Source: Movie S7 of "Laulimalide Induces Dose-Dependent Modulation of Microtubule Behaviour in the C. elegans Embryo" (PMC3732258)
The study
The authors apply microtubule-binding drugs to one-cell C. elegans embryos and film the first mitotic division. They compare laulimalide, a compound from a marine sponge, with paclitaxel and nocodazole at several doses. The eggshell is made permeable by perm-1 or ptr-2 RNAi so that drugs can enter.

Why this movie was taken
It shows one permeabilized embryo given laulimalide at 1 µM, a relatively high dose in this study. Drug in buffer with DMSO (5% at most) is added during filming, at time zero on the printed clock; the methods say this is done after pronuclear centering. Green is GFP-beta-tubulin (microtubules); red is mCherry-histone (chromatin). Single panel, spinning-disc confocal; methods give 5 planes 2 µm apart, shown as maximum projections, every 15 s. The clock, read as min:s, runs from -00:44 to 12:11. No scale bar is seen. Posterior is to the right in the paper's figures, probably here too.

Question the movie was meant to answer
What happens to the microtubules, chromosomes and cell division after this dose of laulimalide is added, and when?

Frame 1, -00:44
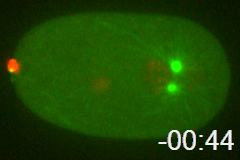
This is a one-cell C. elegans embryo before its first mitosis. The paired sperm-derived centrosomes nucleate dynamic microtubules, and in untreated embryos these bring the pronuclei together, carry the complex to the cell centre, rotate it onto the long axis and then build the spindle. Posteriorly biased cortical pulling makes division unequal, and the anaphase spindle positions the cleavage furrow. Laulimalide stabilizes microtubules in other work, binding tubulin at a site distinct from paclitaxel's [PMC12347508], so the experiment asks which of these steps fail when polymer turnover and placement are disturbed.

Before drug, the embryo appears to be around pronuclear meeting. Two GFP-tubulin-rich centrosomes sit side by side about three-quarters of the way from the polar body, which marks the probable anterior end. They have not taken up positions at opposite ends of a spindle. Fine microtubules radiate from them, some reaching far through the cytoplasm. mCherry-histone marks three nucleus-like bodies. A granular pronucleus, its chromatin probably condensing, lies just anterior to the centrosomes, and a fainter, diffuse body just posterior to them is its likely partner. A smaller, smooth, round body lies about 40% of egg length from the anterior end and may be an extra nucleus. In other work, the main fault of poorly titrated perm-1 RNAi is resorption of the second polar body [PMC3173474], which could leave extra maternal chromatin like this. Centering seems unfinished, although the methods place drug addition after it.

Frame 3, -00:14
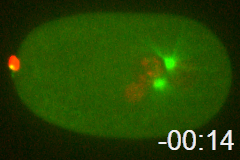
The embryo is still gathering its nuclei and, still without drug, has begun to move the centrosome-pronucleus complex anteriorly. The smooth round nucleus near mid-cell travels about 15% of the egg length posteriorly in 30 s and now abuts the granular pronucleus beside the centrosomes. That directed travel shows it is a nucleus inside the cell and not an out-of-focus polar body. In other work, dynein draws pronuclei along astral microtubules toward the centrosomes, a likely mechanism here.

With the fainter posterior nucleus, which stays behind the centrosomes in all three pre-drug frames, the embryo very probably carries three nuclei. An extra maternal nucleus after a failed or resorbed second polar body would explain this. The study's embryo given 1 µM paclitaxel also starts with three nuclei, while its solvent control starts with two, so this is probably an occasional effect of the permeabilizing RNAi.

Both centrosomes shift anteriorly, by about 3% and 6% of egg length, so their axis tilts slightly toward the long axis, as expected at the start of centration and rotation. The histone signal beside them looks more granular, consistent with condensation. Astral microtubules still reach well into the cytoplasm, the pre-drug baseline.

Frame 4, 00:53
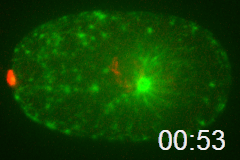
Within 53 s of drug addition, tubulin is assembling all over the embryo and not only at the centrosomes. GFP-tubulin foci, absent before, now stud the anterior cytoplasm, about two dozen of them resolved, and line the cortex, with few in the posterior interior. The study's solvent control shows none, so the drug and not DMSO probably causes them. Laulimalide has therefore probably entered quickly and lowered the tubulin concentration needed for polymerization, letting microtubules form and persist away from centrosomes. Diffuse posterior tubulin drops by about a quarter, which fits a shrinking soluble pool, but the histone background also dims, so an imaging change may contribute. The scarcity of foci around the aster could mean the centrosome outcompetes them locally for tubulin, which is a guess.

One centrosome now carries a denser, brush-like aster with long fibres. The second is no longer distinct; fibres fanning out beside the first may be its out-of-focus aster, since the shifted polar body suggests the embryo rolled.

Chromatin has condensed from granules into a beaded, open ring about 15% of egg length across, just anterior to the bright centrosome. Its outline suggests chromatin lying along the rim of a large nucleus. The small round nucleus is no longer separate, so its chromatin has probably joined this group, and a faint patch remains posterior to the centrosome. The whole complex lies farther anterior, so mitotic entry and centering have continued.

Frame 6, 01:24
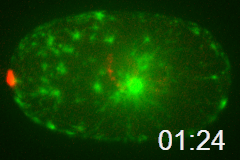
Free tubulin assemblies are coarsening while the centrosomal aster stays large. The anterior foci fall from about 24 to 16 as their average size nearly doubles, and the area they occupy together does not shrink. This favours neighbouring assemblies merging, perhaps through motor crosslinking, over loss of the smaller ones, although the growth of some and loss of others would look similar at this sampling. The cortical foci become thicker patches. One posterior focus carries a short fibre pointing inward, which suggests that these are microtubule assemblies and not inert tubulin aggregates.

The bright centrosome enlarges modestly, as expected with mitotic maturation. It keeps fibres reaching toward the posterior and lateral cortex, less contrasted at 01:24 than at 01:09 but still present, so the free assemblies have not yet visibly starved it of tubulin. A diffuse tubulin patch beside it is probably the out-of-focus second centrosome.

The centrosome and the chromatin ring creep about 4% of egg length anteriorly, so drug has not stopped centration. The ring stays open toward the second aster, and chromatin flecks sharpen within the faint patch posterior to the bright centrosome, strengthening the case for a partner pronucleus there.

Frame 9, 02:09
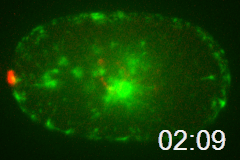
The anterior tubulin assemblies are consolidating while the centrosome-chromatin complex keeps centering without rotating. About 16 scattered foci give way to about six larger clusters nearer the midline, and the largest trails a fibre toward the anterior pole. This fits merging by motor crosslinking better than growth in place, though their combined area now falls by about a third, so some foci have dissolved or left focus. The cortex keeps its patches, and the posterior focus keeps its inward fibre at nearly the same spot, so these assemblies persist.

The bright centrosome, its diffuse partner and the chromatin shift anteriorly together by about 5% of egg length, almost all of it in the last 30 s, bringing the bright centrosome close to mid-egg. Their axis stays mostly transverse. The longest posterior fibres of the bright aster become sparser by 02:09, while its dense inner part stays as wide as before. Laulimalide has thus not blocked centration; rotation may be delayed or impaired.

From 01:54, a tubulin focus overlaps the anterior side of the chromatin ring, and by 02:09 the ring is interrupted there. The focus may be captured or nucleated by chromatin, perhaps as the nuclear envelope opens, but projection overlap is possible.

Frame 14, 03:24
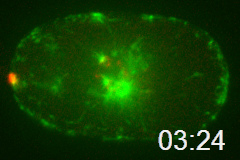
The centering system has stalled while free tubulin assemblies become part of the chromosome region, creating an extra microtubule-organizing site rather than a clean bipolar spindle. By 02:24 two tubulin foci lie against the chromatin. The second may be half of the paired focus already there at 02:09, or the next anterior assembly displaced by about 9% of egg length, perhaps by dynein pulling along astral microtubules; this sampling cannot decide. By 02:39 both foci overlap mCherry-histone. One then joins the bright centrosome's aster, while the other brightens and radiates short microtubules beside a chromatin clump. This strengthens the case for capture.

At those foci the chromatin ring opens, and its broken ends bend inward into two clumps. Tubulin signal inside the ring rises modestly from 01:54 while the surrounding cytoplasm dims, as expected if the nuclear envelope is opening, although the nearby aster may contribute. The rest of the ring keeps its outline, so chromosomes stay spread around the former nuclear rim with no metaphase plate, while a faint chromatin patch remains posterior to the centrosome. In the study's solvent control both centrosomes lie along the long axis by 02:12, with chromosomes between them. Here the axis is still transverse, so rotation now looks impaired.

The remaining anterior assemblies fade, through tubulin loss or leaving focus. The dimming posterior focus drifts inward about 7% of egg length. Cortical patches persist, one with an inward fibre, consistent with stabilized microtubules there.

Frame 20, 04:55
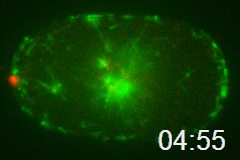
The embryo is in a disordered prometaphase-like state, with microtubules growing into stable bundles while the chromosomes gain no bipolar arrangement. The bright centrosome and its diffuse partner stay near mid-egg on a transverse axis. mCherry-histone still marks a beaded, broken ring between and beside the asters, slightly narrower than before, with the extra focus at one of its clumps. A fainter chromatin group lies posterior to the bright aster. There is neither a plate nor separating masses, whereas the study's solvent control has a metaphase plate by 04:50. Competing arrays probably prevent stable biorientation, but weak histone signal and projection limit this reading.

The anterior cytoplasmic assembly sharpens from a haze into a small aster by 04:25 and holds its position, so its earlier dimming was at least partly focus, not lasting tubulin loss. Its converging fibres suggest motor-focused microtubules without a centrosome.

Cortical foci lengthen into bars along the membrane, consistent with continued polymerization and bundling. From one patch, a fibre extends inward to a tubulin focus near the second aster; whether it carries pulling force is unknown, as the asters barely move. The posterior focus creeps about 4% of egg length inward, its fibre tilting.

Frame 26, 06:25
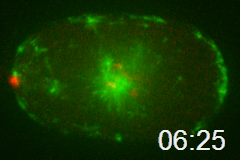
The embryo remains in a prometaphase-like state: its chromosomes have gathered into clearer bodies, but microtubules still do not align or separate them. The broken chromatin ring collapses, and by 06:25 mCherry-histone marks three main clumps: an arc running from the extra focus along the bright aster's posterior side, one inside the bright aster and one at its posterior edge. The last has condensed from the faint posterior group and drawn a few percent of egg length inward, so it may be the partner pronucleus's chromatin. The clumps draw together or hold their distances, so this is not anaphase segregation. The extra focus begins to blend into the bright aster, whose core becomes less concentrated and more fibrous, probably as competing arrays interlock. The second aster dims in place, through tubulin loss or defocus.

Cortical bars join into longer tracts, especially at the posterior pole, while one lateral bar shortens into a compact patch and leaves a gap beside it. Motors or cortical flow could gather stabilized bundles this way. The anterior aster persists, and the posterior focus drifts about 3% of egg length inward. No furrow is visible.

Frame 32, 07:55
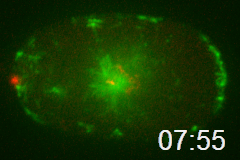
The embryo remains in a prometaphase-like state, but its microtubules may now be gathering some chromosomes beside and between the two asters. By about 07:25 the chromatin arc and the posterior mCherry-histone clump are linked by a ragged chain between them, along the side of the bright aster that faces its dim partner and the posterior. The clumps draw about 2% of egg length closer as this happens. This could be a weak attempt at biorientation, or chromosomes collecting at the bright aster's rim. A compact chromatin bar stays inside the bright aster, outside that chain, so there is still no single metaphase plate and no anaphase separation. The study's solvent control has separated its chromosomes and begun to furrow by 07:15. In other work, the spindle checkpoint delays worm embryos with defective spindles, less efficiently than in some other animals [PMC7290841]; it may be acting here.

The extra focus loses its discrete core and becomes a brush continuous with the bright aster, supporting gradual interlocking of the arrays. The posterior focus loses its fibre and fades, by disassembly or defocus, while the anterior aster flattens into a short bundle. Posterior cortical tracts persist, while elsewhere the cortical tubulin gathers into separate patches. One still sends a thin fibre toward the extra focus without visibly moving it. No furrow is visible.

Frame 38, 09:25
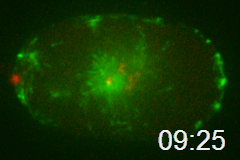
The embryo still has not segregated its chromosomes, while its stabilized microtubules condense into focused bundles. At the posterior cortex, the nearly continuous tubulin tract resolves by about 08:40 into bright foci joined by thin strands. Motors or cortical flow probably gather existing bundles, although partial disassembly could also leave such beads. Near the anterior cortex, tubulin similarly gathers into a small aster-like cluster. In the posterior cytoplasm a focus with an inward fibre is distinct again by 09:25; if it is the earlier one, it had mostly left focus rather than disassembled.

The bright aster's fibres become more distinct and spread wider, and the second aster sends a long, bent bundle toward the cortex by 09:25. This could reflect continued stabilization or a shift toward mitotic exit, when asters normally lengthen, but sharper focus may contribute.

The chromatin bar inside the bright aster rounds into a compact spot, and the posterior chain parts into two clumps. The distances between the three bodies change by only about 1% of egg length, so this is local rearrangement or tilting and not anaphase. The chain has not matured into a plate, which weakens the earlier idea of a biorientation attempt. No furrow is visible.

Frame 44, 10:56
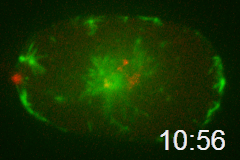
The embryo still forms no plate, but one chromosome group now moves slowly away from the others. The chromatin spot inside the bright aster shifts anteriorly while the upper of the two posterior clumps shifts toward the second aster, so the gap between them widens by nearly 4% of egg length; the gap to the larger posterior clump grows by about 2%. The two posterior clumps keep their spacing. This is slower and smaller than anaphase in the solvent control, and the groups are unequal, with no plate before them. It could be motors pulling each captured group toward its own aster, or a feeble anaphase-like movement. The upper clump also draws out into two unequal spots, probably through local pulling or tilting.

At the posterior cortex, separate lateral foci line up by 10:11 and form a nearly continuous bar by 10:56. Similar foci beside the anterior pole become a tract by about 10:26. Continued polymerization and bundling of drug-stabilized microtubules probably bridge the gaps, though focus may contribute. The anterior cluster joins its cortical neighbour and extends fibres inward, and the posterior arrays splay short fibres. This suggests that cortical sites now organize microtubules without centrosomes, by motor focusing or local nucleation.

The central asters neither lengthen nor move apart appreciably, and there is no furrow. Chromatin stays condensed, consistent with a continuing mitotic delay, although the slow separation leaves late mitotic exit possible.

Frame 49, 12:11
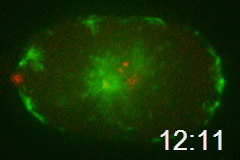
The embryo ends the movie without dividing, its microtubules still held at the cortex and in one fibrous central aster. The asters stay in place on their transverse axis. The bright aster dims slightly but keeps distinct fibres, while the second aster loses its bent bundle and blurs into haze. The anterior cytoplasmic assembly almost disappears. Tubulin loss or defocus could explain these losses.

Cortical bundles keep remodelling locally. The anterior cluster's thin arms give way to a compact brush, and one posterior bundle develops an inward-curving loop between 11:41 and 12:11, perhaps as motors bend or splay stabilized microtubules.

The chromatin groups stop moving apart and keep their spacing, unlike an anaphase that runs to completion, and no furrow or re-formed nuclei appear. The spot inside the bright aster loses about half its histone signal, more than the posterior clumps do, so early decondensation is possible, though bleaching, focus or spreading of that chromatin could produce this. More than 12 min after drug, when the study's solvent control had begun to divide by 07:15, this dose has apparently left abundant microtubules without a functional bipolar spindle. Prolonged mitosis is likely, but late exit without full segregation cannot be excluded.

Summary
In the one-cell embryo, two centrosomes organize dynamic microtubules that normally gather, center and rotate the pronuclei, then build a bipolar spindle. Before drug, the centrosomes lie posteriorly with long, fine asters (-00:44), and a third, smaller nucleus moves to join the pronuclei beside them (-00:14). By 00:53, microtubule assemblies fill the anterior cytoplasm and line the cortex, as expected if laulimalide lowers the tubulin concentration needed for polymerization. Chromatin still condenses, into a ring outlining a large nucleus, and the complex keeps centering until about 02:09, but its axis stays transverse. Free assemblies coarsen, apparently by merging, and the main aster's longest fibres thin out only around 02:09. One or two assemblies associate with chromatin around 01:54–03:24, where the ring opens, adding an extra organizing site. By 04:55, cortical foci have lengthened into bars and tracts that keep remodelling, while the central arrays interlock. The chromatin ring collapses into clumps (06:25). Between about 09:10 and 10:56 one group drifts slowly from the others, then stops. By 12:11 the second aster is hazy, some chromatin has faded, and the cell remains undivided.

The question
The movie answers this clearly for microtubules and division, and partly for chromosomes. Ectopic microtubule assemblies form throughout much of the cytoplasm and at the cortex within 53 s (compare -00:44 with 00:53 and 01:24). Chromosomes condense but form no metaphase plate and complete no anaphase (04:55, 07:55, 12:11); the small late separation (09:25–10:56) is unequal and far short of segregation. No furrow forms by 12:11. The study's solvent-treated permeabilized embryo has a plate by 04:50 and a furrow by 07:15, so DMSO and permeabilization alone do not explain the failure. The cause is probably the loss of a functional bipolar spindle, but weak histone signal and projection hide attachments, and delayed mitosis cannot be separated from late exit without segregation. The study's 100 nM laulimalide embryo shows small asters and no ectopic assemblies, so the response appears to differ with dose. This is one embryo, treated before centration finished and probably carrying an extra nucleus.

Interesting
1. Early cytoplasmic assemblies crowd the anterior and are sparse posteriorly (00:53–01:24). Centrosomes may deplete tubulin locally, or polarity may regulate nucleation. The pattern is clear here; its cause is uncertain. Adding drug after centering, ablating centrosomes or disrupting PAR polarity would separate these.

2. Acentrosomal foci meet chromatin around 01:54–03:24 exactly where its ring opens, and one then merges with the main aster. Nuclear envelope breakdown may expose chromatin that captures or nucleates microtubules. I am fairly sure of the association, less sure of capture. Faster 3D imaging with envelope and centriole markers, plus dynein or kinesin depletion, would test it.

3. Three nuclei are visible before drug. In other work, the main defect of poorly titrated perm-1 RNAi is second-polar-body resorption [PMC3173474], which would leave an extra maternal set; the study's 1 µM paclitaxel embryo also starts with three nuclei. I am fairly confident of three nuclei, less of their origin. Extra chromosomes could confound the chromosome phenotype, so imaging from meiosis and repeating the drug in embryos with two pronuclei would settle it.

4. One chromatin group leaves the others by about 5% of egg length between 08:55 and 10:56. This may be slow motor pulling in prometaphase or an abortive anaphase. A securin or cyclin B reporter would tell which.

